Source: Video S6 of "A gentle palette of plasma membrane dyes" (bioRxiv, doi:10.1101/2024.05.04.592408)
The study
The authors make the PK Mem dyes, fluorescent plasma membrane stains in which a cyanine dye is joined to membrane anchors and a triplet-state quencher (cyclooctatetraene). They test staining, photobleaching and phototoxicity in cell lines, primary cells and brain tissue, using several kinds of microscopy.

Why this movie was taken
It is a test of the dye in live, time-lapse super-resolution imaging. It shows the growth cone (the structure at the tip of an axon) of a live cultured hippocampal neuron; the species is not stated in the text available. Single panel, greyscale; the only marker is the membrane dye, so brighter means more dye signal. Imaging is by STED, which uses strong light. The caption and main text say the dye is PK Mem 590, but the label in the frames says PK Mem 555; which is right is unsure. No comparison dye is shown. The printed clock (min:s) runs from 00:00 at frame 1 to 02:06 at frame 15, about 9 s per frame. The file holds more frames than this, so some are probably repeats. Scale bar 2 µm.

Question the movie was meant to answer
What, if anything, changes in the shape of the growth cone and in the membrane signal during repeated STED imaging?

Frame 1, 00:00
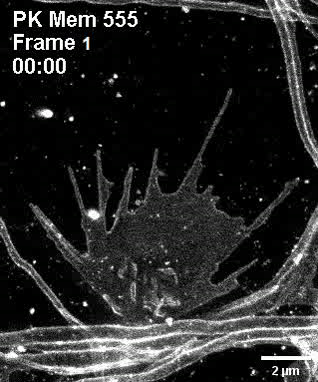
A growth cone, the motile tip of an axon, is spread flat beside a bundle of neurites, from which it seems to emerge. In growth cones generally, actin polymerising at the front pushes out the thin lamellipodial sheet and bundles into filopodia that probe the surroundings, while myosin-driven retrograde flow carries actin back toward a central domain holding microtubules and organelles. Advance or retraction depends on the balance between them, and on membrane being added by exocytosis and recovered by endocytosis.

Only membrane is labelled here, so the cytoskeleton must be inferred from shape. The cone looks well spread: a broad, evenly stained sheet about 6 µm across carries several straight filopodia, the longest 4–5 µm, and some have webbed bases where the sheet probably extends along them. Filopodia and neurites show paired outlines because their membrane is seen edge-on. Near the base, brighter loops, short tubules and puncta could be internalised membrane, organelles that took up dye, or surface folds; one image cannot separate these.

There is no beading or blebbing, so the cone starts without obvious damage. The test is whether it keeps remodelling, and its membrane stays labelled, under repeated intense STED light, which can bleach dye and generate damaging reactive oxygen.

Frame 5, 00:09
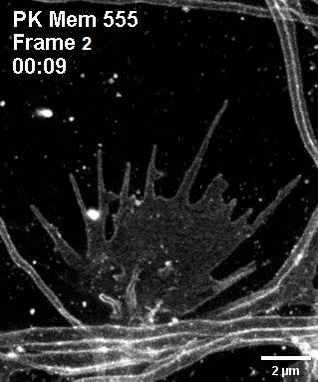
The growth cone is remodelling within 9 s, and unevenly. The longest filopodium shortens by about 0.5 µm, while the flank beside it pushes out a blunt lobe and short spikes, and the next long filopodium lengthens slightly. Neighbouring neurites stay put, so this is not drift. The mix suggests that local actin assembly, probably set against retrograde flow, decides the fate of each stretch of edge.

Membrane now bridges two filopodia, closing a gap between them, and the thin filopodium nearest the bundle has become a broader process, probably because the sheet spread along it. On the opposite flank the rear margin, sharp at the start, turns faint and hazy, so the sheet there is thinning, withdrawing or lifting off the focal plane.

Near the base, an arc and loop give way to an elongated, double-walled profile, and the rod at the flank now looks like a bent tube. Such quick change suggests flexible tubules or folds, but does not prove endocytosis. Sheet and neurites dim alike by roughly 10–20% and fine detail softens, which points to focus or display scaling rather than thinning or bleaching of the cone. No beading or blebbing appears.

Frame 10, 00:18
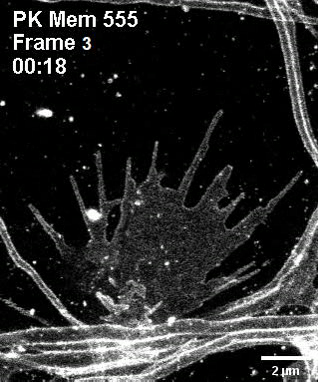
The growth cone keeps remodelling its edge, with gain and loss still side by side. The longest filopodium loses roughly another 0.4–0.5 µm, while the blunt lobe beside it sharpens into a longer, pointed protrusion, as if spreading actin had been gathered into a bundle. Between two filopodia on the other side, the sheet advances and buries their bases, so a filopodium can look shorter there without its tip retracting.

The broad process nearest the bundle now appears as parallel thin strands, so it may have been adjacent filopodia with a temporary web rather than a stably spread sheet. The opposite flank stays faint, as if thinned or lifted from focus, and beyond it a separate strand about 2 µm long appears fully formed, more likely settling into focus than newly grown.

At the base, the double-walled profile gives way to a crumpled patch, which fits flexible folds or ruffles, though moving internal membranes remain possible.

Edges stay continuous, without beading or blebbing. The whole field brightens again to about its starting level, and the sheet keeps most of its brightness relative to the neurites. Bleaching is therefore not evident yet, and raw brightness cannot measure membrane gain or loss here.

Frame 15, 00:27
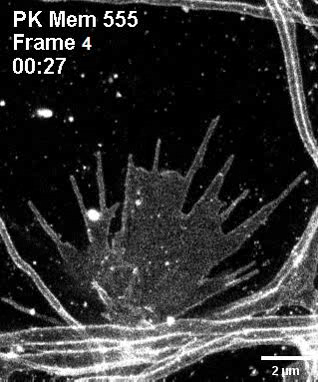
The growth cone has shifted towards net spreading. Between two filopodia at its front, the sheet advances about 0.5–0.7 µm, several µm per minute. The filopodium in the middle keeps its tip in place while its base is buried, which supports the earlier reading that such shortening need not be retraction. Actin assembly probably outpaces retrograde flow along this stretch. The pointed protrusion extends another 0.4 µm or so into a slender tip, while the longest filopodium's retraction slows to roughly 0.2–0.3 µm.

The bridge between two filopodia breaks into a free spike, so it was a transient contact rather than a lasting closure. The faint flank is stained again, though its margin is still hazy, so its loss was reversible, either by re-spreading or by returning to focus.

At the base, the central bright folds shrink and the crumpled patch gives way to a faint ring about 1 µm across, while the tube at the flank draws out into a line about 1.5 µm long. Unfolding ruffles could supply membrane to the sheet, but the ring could also be a macropinosome. No beading or blebbing appears.

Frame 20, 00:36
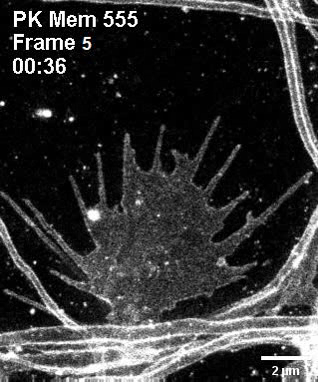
The growth cone now redistributes its sheet, gaining in some clefts about what it loses in others. The clefts between two front filopodia and near the bead-like spot fill with sheet by about 1 µm, while the flank on the side of the neighbouring neurite draws its edge back by roughly half that. Three front filopodia lengthen by 0.5–0.9 µm, or about 3–6 µm/min, a rate actin assembly at their tips could plausibly sustain. The filopodium that had been retracting since the start holds its tip, so its retraction has ended or paused. The long filopodium on the neurite side, which has lengthened slowly from the start, gains about another 0.3 µm.

On the opposite flank, two processes, about 2 and 4–5 µm long, appear fully formed. Growing the longer within 9 s would need about 30 µm/min, several times the fastest tip here. Tip speeds up to 0.8–1 µm/s are cited for growth cones (PMC3749134), so this is not impossible, but they more probably swung or settled into focus. This favours a return to focus over re-spreading for that flank's earlier recovery.

The basal folds flatten and the ring gives way to puncta and a smaller loop. This suits relaxing ruffles, though a shrinking or moving macropinosome remains possible. Membrane outlines stay continuous, with no beading or blebbing.

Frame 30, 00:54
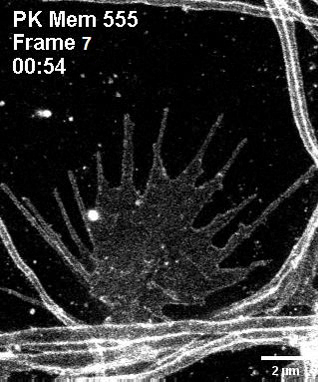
The growth cone moves from spreading its sheet towards filopodial extension. At the front, two filopodia advance their tips by 0.8–0.9 µm while the sheet between them withdraws about 1.3 µm over 18 s, so part of their added length is uncovered shaft. Another cleft deepens by roughly 1 µm on the flank, yet the sheet still advances about 1 µm beside the front filopodium. Retrograde flow probably now exceeds assembly locally, while polymerisation continues at filopodial tips.

A short spike leans into its neighbour and they join, leaving a forked base, probably by lateral zipping. On the opposite flank, one process sweeps towards adjacent strands until it is no longer separate: it may have bundled with them or left focus. Nearby another filopodium, first faint and then sharp, comes into view. The neurite-side filopodium, which has lengthened from the start and is now the longest, reaches the neighbouring neurite at the edge of view; adhesion is unproven.

Basal membrane passes from a crumpled patch to linear folds, favouring ruffling over a persistent vacuole. Relative to the neurites, the sheet has lost over a quarter of its signal in 18 s, which fits bleaching or thinning, but there is no beading or blebbing.

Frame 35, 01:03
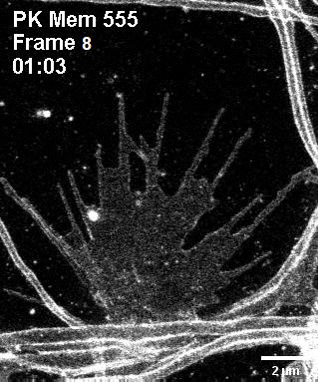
The growth cone resumes spreading its sheet while its front filopodia keep lengthening, so the earlier move towards filopodial extension was local and brief. Two front filopodia advance by about 0.7–0.9 µm, and the sheet beside the first moves forward by a similar distance. On the flank, sheet fills the cleft between the longest filopodium and its neighbour, yet the next cleft deepens by about 1 µm, again suggesting locally set actin assembly and retrograde flow.

A strand now links the two front filopodia around an open window, probably a lateral contact. Across the cone, paired strands come together as one process, favouring bundling, and a web forms at its base. The longest filopodium now bends where it meets the neurite, as if slack or held there.

The base widens by roughly 1.5 µm along the bundle as its linear folds disappear, which fits unfolding, though refocusing could contribute. Membrane outlines remain traceable, without beading or blebbing.

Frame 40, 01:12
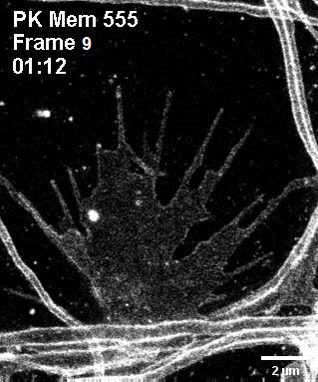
The growth cone consolidates its front by filling between filopodia, while edges nearby give way. The strand linking the two front filopodia becomes the margin of a continuous sheet as the window behind it, about 1.5 µm deep, closes; such contacts may serve as scaffolds for lamellipodial spreading. The neighbouring sheet advances about 0.8 µm, burying shaft as the leading tip gains only about 0.3 µm, so protrusion has shifted from tips to sheet.

Toward the longest filopodium, two clefts deepen by about 0.5 µm and a gap opens between two filopodia bridged farther out, fitting local withdrawal. That filopodium still meets the neurite and keeps its bend, while the place where it meets the neurite shifts along it by about 0.4 µm, so the process is slack or sliding rather than pulled taut. Its tip may lie outside the view.

Several puncta within the sheet hold position while its edges move by 0.5 µm or more. They are probably substrate-bound dye or adherent membrane rather than cargo riding retrograde flow, which weakens the endosome reading for these spots. The last short fold inside the base has gone, though the rear margin opposite the neurite contact stays unusually bright; no beading or blebbing appears.

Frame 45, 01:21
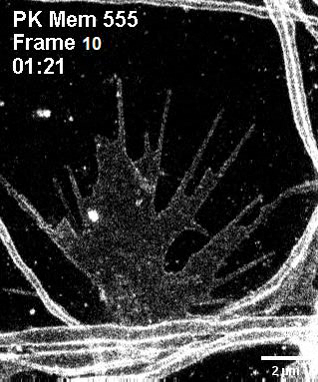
The growth cone now splits its behaviour by side: the front still protrudes while the flank beside the longest filopodium withdraws. The leading filopodium gains about 0.4 µm and the sheet next to it about 0.5 µm. Between the two front filopodia, membrane spreads past the strand that was its margin. That strand becomes a thickened ridge whose inner end shifts rearward by perhaps 0.7 µm, probably a fold or actin rib riding retrograde flow.

On the flank, several clefts deepen by about 0.5 µm while filopodial tips barely move, so their shafts are uncovered. Retrograde flow or contraction probably exceeds assembly there. A spike swings onto the longest filopodium's shaft, enclosing a rounded window that widens rather than fills, so a bridge alone does not ensure spreading.

A punctum at that cleft's edge now seems left on bare substrate, supporting the substrate-bound reading. Greater graininess suggests weaker signal with rescaled contrast; no beading or blebbing appears.

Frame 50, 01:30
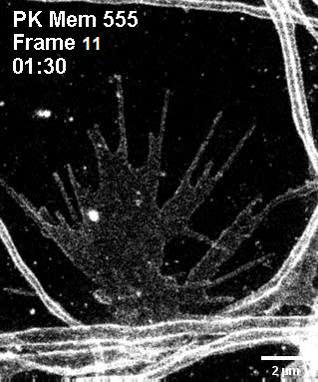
The flank of the growth cone is giving way at its root. Beside the longest filopodium, the rounded window erodes toward the cone by roughly 0.5–1 µm, so the webbed process there now tapers to a narrow neck. Farther out, membrane fills much of the slit between that filopodium and the adjoining spike. Withdrawal is therefore local rather than a collapse, probably contraction or retrograde flow outpacing assembly at the base. The neurite contact persists, and the bridging strand stays unfilled.

At the front, the long filopodial tips hardly move while the sheet reshapes: the blunt lobe becomes a finger as the edge beside it retreats about 0.5 µm. The ridge disappears, favouring a transient fold over a lasting actin rib. Across the cone, a triangular web resolves into short spikes.

At the base, the bright stretch of rear margin opens into a loop, with a line of puncta inward of it. Basal folding had therefore dwindled rather than ended; renewed ruffling, internalisation or refocusing could explain the loop. No beading or blebbing appears.

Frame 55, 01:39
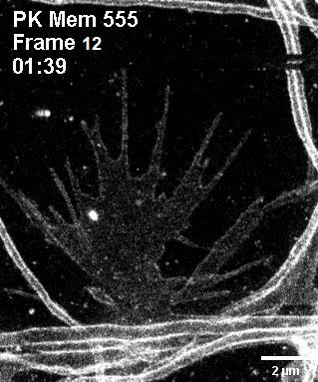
The growth cone loses sheet at its flank base while its filopodia persist, so withdrawal has spread from the root of the longest filopodium to the margin beside the bundle. There the sheet edge retreats about 1–1.3 µm, and a short spike now looks much longer with little change at its tip: its shaft was uncovered rather than extended. The shafts at this root now cross as separate strands with thin web between them, suggesting that contraction or retrograde flow cleared the sheet around stiffer actin bundles. Farther out, membrane closes most of the remaining slit, and the neurite contact holds.

At the front, the finger splits into two slender filopodia, each gaining a few tenths of a micrometre. The sheet between the two long front filopodia recedes about 0.5 µm, while the next cleft fills by a similar amount.

The basal loop stretches into a flattened, double-walled profile, favouring a fold. The cone looks dimmer, probably bleached, but shows no beading or blebbing; the neurite's sharp gap follows scan lines, so it is not severed.

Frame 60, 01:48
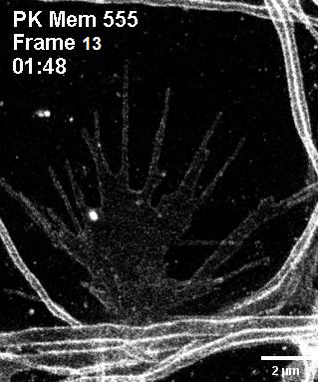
The growth cone pulls its sheet back at the front while most filopodial tips hold, so withdrawal is no longer confined to the flank. Between the two long front filopodia the edge retreats about 0.6 µm into a smooth, concave margin, and the next cleft deepens similarly. On the opposite side, the web near the bead-like spot also clears. Sheet assembly is probably losing to retrograde flow or contraction, yet the leading filopodium still gains about 0.4 µm, so tip polymerisation need not stop with it. The outermost front filopodium shortens by about 0.3 µm.

The flank root partly recovers: the lower spike is no longer separate, probably having swung into its neighbour, and web fills between their bases. The strand to the neurite-contacting process now lies straight, perhaps under tension, and that process narrows.

The basal profile lengthens along the margin, so it could be a short process rather than a fold. The neurite is continuous again, confirming the scan artefact. Signal is weak, but no beading or blebbing appears.

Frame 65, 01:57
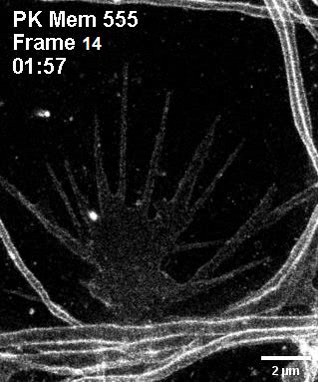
The growth cone is paring down towards its filopodial core, as sheet and web withdraw while most tips hold. Between the two long front filopodia the margin loses about another 0.5 µm, yet their tips shorten by only about 0.1 µm, exposing more shaft. On the side opposite the neurite contact, the broad process thins to a narrow strand and a short spike on it is no longer separate; nearby, one of the two slender filopodia formed from the finger also disappears, through zipping, retraction or loss of focus.

The neurite-contacting process unwebs into a fork: the neighbouring filopodium that had webbed onto it becomes a free spike roughly 0.5 µm longer, while the other branch keeps contact. With its bend gone, that branch now runs nearly straight to the neurite, as it would if it had come under tension. At the root, sheet rounds off the corner into a smooth, concave margin, as membrane under tension would. A front cleft narrows to a small window.

Contraction or retrograde flow probably still exceeds sheet assembly. Phototoxic retraction cannot be excluded without a control, but no beading or blebbing appears; dimming probably reflects bleaching.

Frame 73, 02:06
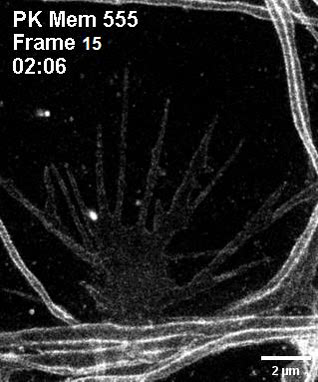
The growth cone has moved into broader withdrawal, and some front filopodial tips now retreat with the sheet. Around the leading filopodium the margin falls back another 0.8–1 µm, while that tip and its neighbours shorten by about 0.2–0.4 µm. The small window opens into a slit. Rearward actin flow or contraction probably outpaces assembly across the front. A punctum there holds still as the edge passes behind it, again favouring substrate-bound material.

Other parts still build. The free branch of the neurite-contacting process gains about 0.4 µm, and its root joins the lower spike about 1 µm farther out, by zipping or webbing. Opposite, a strand about 2 µm long newly spans from the broad process almost to the tip of a slender filopodium. It reaches farther out than the spike lost there earlier, so it need not be the same one; peeling away from its neighbour or settling into focus would explain its sudden length better than growth.

After 126 s the cone has less sheet but still remodels, and its dim outline stays traceable without beading or blebbing. Natural cycling and light-induced retraction remain unresolved without a control.

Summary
The growth cone continually remade its edge. Elsewhere, such cones protrude by actin assembly, pull back by retrograde flow and myosin contraction, and trade membrane through folds and vesicles. Here only membrane was labelled, so those drivers are inferred.

From 00:00 to 00:18 neighbouring stretches of edge gained and lost ground together. From 00:27 to 01:12 the front mostly spread: sheet filled between filopodia, filopodia lengthened by up to about 6 µm/min, and basal folds flattened, though local clefts kept opening. Sheet area, webs included, grew by roughly 15–20%. By 00:54 a flank filopodium that had lengthened from the start, now the longest, met a neighbouring neurite, and that process stayed in contact.

From 01:21 the flank withdrew at its root, yet area held until about 01:39; by 01:48 the front withdrew too. By 02:06 the front margin lay roughly 2.5–3 µm behind its 01:12 position and sheet area had fallen by about a quarter to two-fifths, leaving long, exposed filopodia. Sheet assembly probably lost to flow or contraction while actin bundles persisted. Strands still joined and separated to the end, so the cone was remodelling rather than fully collapsing.

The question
The movie answers this partly. Shape change is clear: the cone spreads between 00:00 and 01:12, then loses sheet by 02:06, while most filopodia survive without beading or blebbing. Its membrane remains traceable throughout, so the dye supports 15 STED frames.

Raw brightness rises and falls across the whole field, so contrast or focus varies. Compared with a neurite in the same frames, the sheet changes little until about 00:36, then falls to about a third of its starting ratio. The immobile bead-like spot, which cannot thin as a sheet can, falls to about half. Bleaching is therefore probable, though thinning, focus, display saturation or unbleached dye arriving in neurites could contribute. Without low-light or comparison-dye controls, late withdrawal cannot be assigned to phototoxicity or normal cycling, and the dye's relative performance is untested.

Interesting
1. Sheet and filopodia uncouple. From 01:12 to 02:06 the leading tip ends about 0.7 µm farther forward while its surrounding sheet retreats nearly 3 µm. Branched-actin sheet and bundled filopodia may be regulated separately, or adhesions may hold the filopodia: in fibroblasts, filopodial shaft adhesions mature with local cycles of lamellipodial advance and retraction (PMC4167701). The behaviour is clear; the mechanism is a guess. Test with actin and adhesion reporters, and Arp2/3, formin or myosin II inhibition.

2. Basal folds may store membrane. They flatten as the sheet spreads (00:27–01:12), though the rear margin stays bright, and a loop or double-walled profile forms there during withdrawal (01:30–01:39). Confidence is low to moderate, since focus, endocytosis or a short process could contribute. Test with rapid 3D imaging, endocytic markers and dynamin inhibition.

3. The neurite contact may be adhesive. The process bends at 01:03, stays bent through 01:48 and is nearly straight by 01:57, after the sheet at its root has withdrawn, so it could bear tension or help choose a path. Its meeting point also slides by nearly 1 µm along the neurite, and its tip lies at or beyond the edge of view, so firm attachment is unproven. Test with a wider field, adhesion-molecule imaging or blockade, and laser cutting to measure recoil, under low-light controls.

